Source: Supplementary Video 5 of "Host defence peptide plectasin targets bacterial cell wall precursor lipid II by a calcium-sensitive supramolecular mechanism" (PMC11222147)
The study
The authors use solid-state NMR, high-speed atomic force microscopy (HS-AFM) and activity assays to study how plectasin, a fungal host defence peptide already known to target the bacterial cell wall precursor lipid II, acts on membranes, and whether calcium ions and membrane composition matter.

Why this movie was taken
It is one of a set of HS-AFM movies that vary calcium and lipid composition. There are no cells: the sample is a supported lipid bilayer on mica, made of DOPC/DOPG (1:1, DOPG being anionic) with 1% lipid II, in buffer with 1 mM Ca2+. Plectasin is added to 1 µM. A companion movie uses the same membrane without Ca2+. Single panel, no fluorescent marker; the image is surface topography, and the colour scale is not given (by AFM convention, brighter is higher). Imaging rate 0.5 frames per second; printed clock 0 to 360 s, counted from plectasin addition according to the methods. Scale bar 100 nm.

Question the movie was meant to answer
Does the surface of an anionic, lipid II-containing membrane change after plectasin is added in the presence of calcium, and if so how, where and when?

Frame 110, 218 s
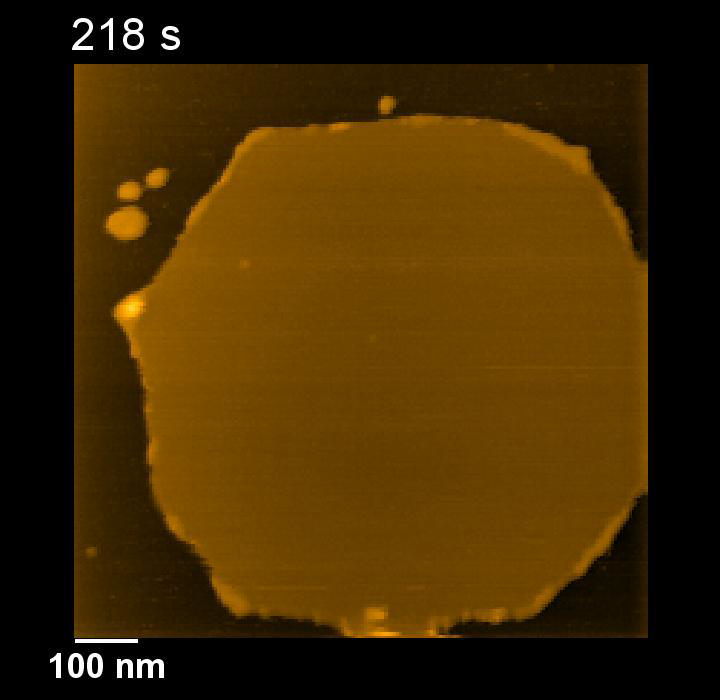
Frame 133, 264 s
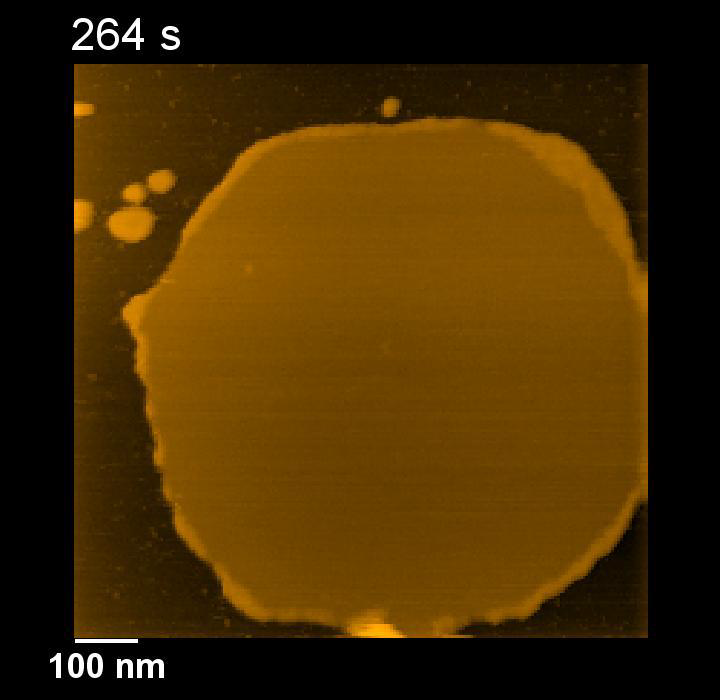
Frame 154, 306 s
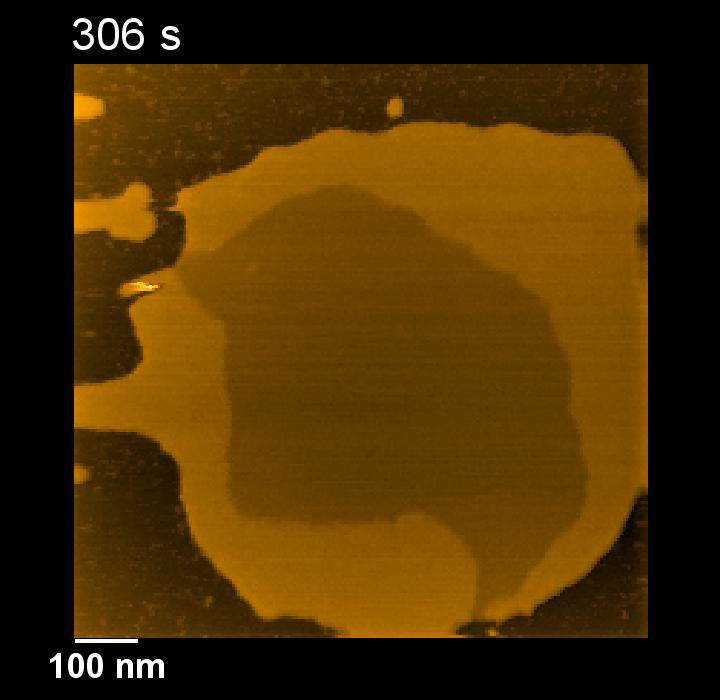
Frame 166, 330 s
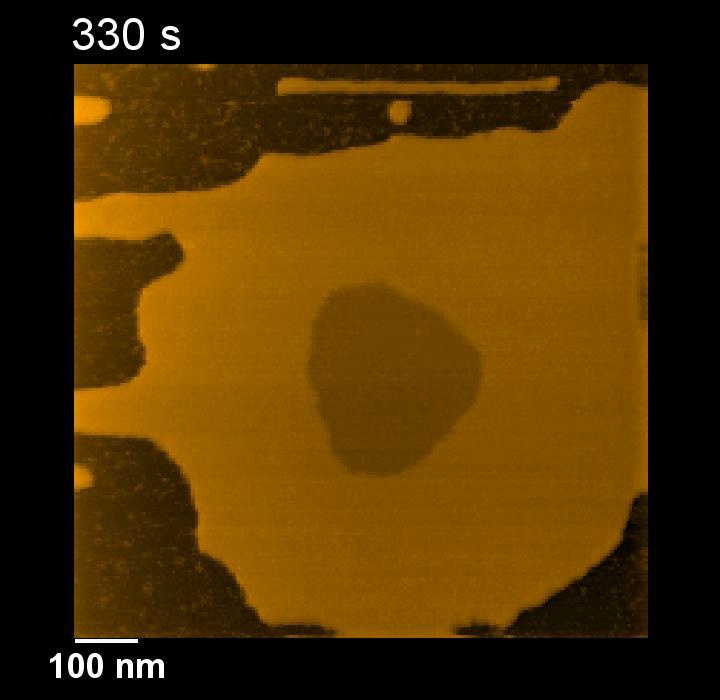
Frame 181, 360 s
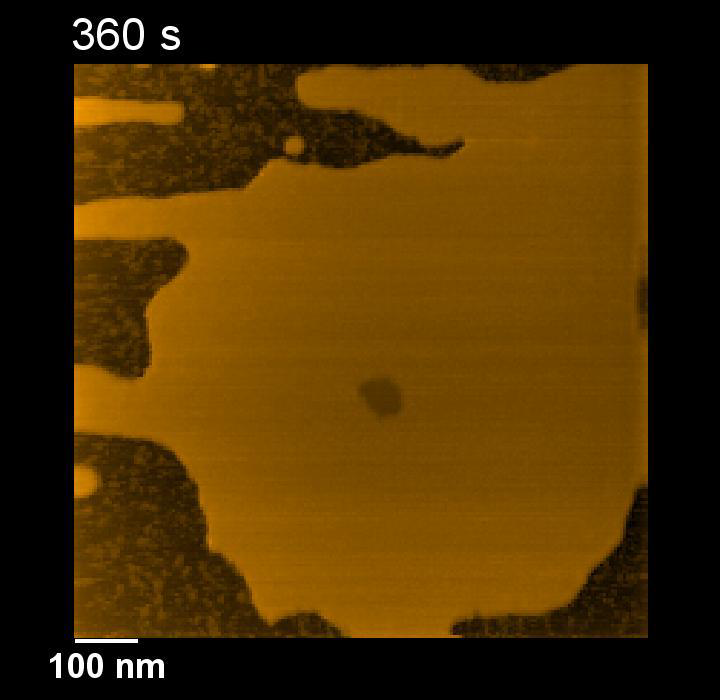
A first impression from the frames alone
The enclosed low phase shrinks to about 2% of its area, too little to be a reservoir of excluded DOPC. Frames: by about 314 s the raised phase seals off the original bilayer. By my rough outlines the island falls from about 150,000 nm² at 318 s to about 3,500 nm² at 360 s, with no visible channel out. Established: half the phospholipid is DOPC. Inference: if the raised phase excluded DOPC, roughly half the enclosed area should have stayed low. DOPC must therefore be built in, be covered, or pass through the raised phase. This weakens the earlier suggestion, in Note 20 and the summary, that the island stalls because it is enriched in excluded DOPC. A component of only a few per cent could still stall it. It also suggests the peptide layer organises the whole bilayer, or lies over or under it, rather than sorting it into two lipid phases.

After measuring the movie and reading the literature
Peptide carpet closes over nearly the whole membrane
In one movie of the antibiotic plectasin, its raised layer spreads inward until only about 2% of an enclosed patch of original membrane stays low, which fits the authors' own description of a layer lying on top of the membrane.

What cannot be tested comes first. Height images do not show which lipid is where, so DOPC sorting in this calcium-containing mixed membrane has no direct test here. No DOPC-only movie with free calcium closes over (0 of 1).

The observation is real, in one island of one movie. The raised phase grows inward from the rim. A low neck reaches bare mica at 310-312 s and is closed at 314 s. The enclosed island then shrinks from 176,750 nm² at 314 s (159,500 at 318 s) to 3,240 nm² at 360 s, about 2%. The border step holds near 50 colour units, and other thresholds change the final area by 12-14%, so blur or scaling is not the cause. Three late frames nearly repeat the one before; a burst and pause near 334 s must be ignored.

The inference that the island is too small to store half the phospholipid is sound, but it argues against a view I did not find in the paper. Sibling movies help. Raised material forms on DOPC-only membranes in 3 of 3 movies, so DOPC is not generally incompatible with it. It closes over the field in 1 of 3, with calcium plus EDTA. The other two keep low surface to the end, which speaks for slower or incomplete coverage. In DOPC/DOPG without calcium the low surface also goes. In-field membrane area barely changed while over a quarter of the patch converted, but the patch is clipped.

The authors already describe a sheet about 2 nm thick on top of the membrane, growing inward from the edge. Fig. 4g prints this island at 320 and 350 s and the next legend speaks of full coverage. Fig. 5b gives about 5 nm for bilayer and about 7 nm for the layer. Annexin-V lattices also fully cover half-DOPC patches. A layer over the bilayer gives no reason to expect half the area to stay low. How such a layer is made with only 1% lipid II and a 1:1 complex is not settled.

What remains is the ending. The front runs at about 6-10 nm/s, then below 2 nm/s after 346 s. A plateau fits best, but a power law to zero is only modestly worse and the plateau moves with the window. Slowing is seen; stopping and its cause are untested, and the pinning tests failed. Overall this is a sound measurement of something the source already shows, with a small unexplained tail.

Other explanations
1. Bulk DOPC is sorted out and stored in the island. For: mixed composition and late slowing. Against: only 2% stays low; raised material on DOPC-only membrane 3 of 3. About 0.02.
2. DOPC is sorted out but leaves through or beneath the raised phase, or off-field. For: clipped field, outgrowths over mica, merging neighbours; two DOPC-only movies not closed. Against: no low rim, in-field area steady in 284-304 s, Video 3 closes. About 0.1.
3. Partial PG enrichment in one leaflet under a continuous carpet. Height images cannot test it; compatible with the overlay. Cannot tell.
4. A minor excluded component, trapped water or lower-leaflet material slows the last island. For: slowing below about 60 nm effective radius; plateau fit preferred. Against: a power law to zero is only 7 AICc units worse, and the plateau shifts with the window; peptide or lipid II depletion, or pinning, would look the same. About 0.2 for the slowing alone.
5. Pinning at a fixed defect: not tested. Two registrations failed.
6. Blur, threshold or display scaling. Against: constant step and threshold tests. Below 0.02.

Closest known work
PMC11222147 (source; opened): nearest. Same movie, carpet on the membrane, near-closed island in Fig. 4g. Left as new: the area curve, the late slowing and the lipid-budget remark.
PMC6957514 (annexin-V; opened at selected passages): nearest other paper. A Ca2+-dependent 2D lattice covers DOPC/DOPS 50:50 patches fully within 80 s and orders the lipids beneath, so covering a half-DOPC membrane is not new. Differs: another protein, no lipid II, the patch shrinks at the start.
PMC13139365 (NZ2114, a plectasin derivative; opened at selected passages): same lipids with 1% lipid II; with Ca2+ its structures are called indistinguishable from plectasin's. No enclosed island in the passages read.
PMC9365693 (teixobactin; opened at selected passages): lipid II-dependent fibril sheets that sink, displace phospholipid and thin the membrane; opposite height change.
PMC11440642 (N-alkylamide 3d; opened at selected passages): carpets nucleate and cover a membrane; small molecule, no lipid II.

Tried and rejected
Global segmentation failed on late frames and was replaced. The burst and pause at 334-336 s is a repeated frame. My earlier wording that a plateau fits far better than decay to zero was too strong: it held against a plain exponential only. Pinning: feature tracking failed after 342 s; edge registration recovered a known shift of (4, -3) px as (2.6, -2.4) px, so its result is not used. Three-level fractions for Videos 1 and 3 were spoiled by side shading. Two-level fractions in Video 3 from 190 s split noise and are not used as areas. A closed lipid balance is not possible.

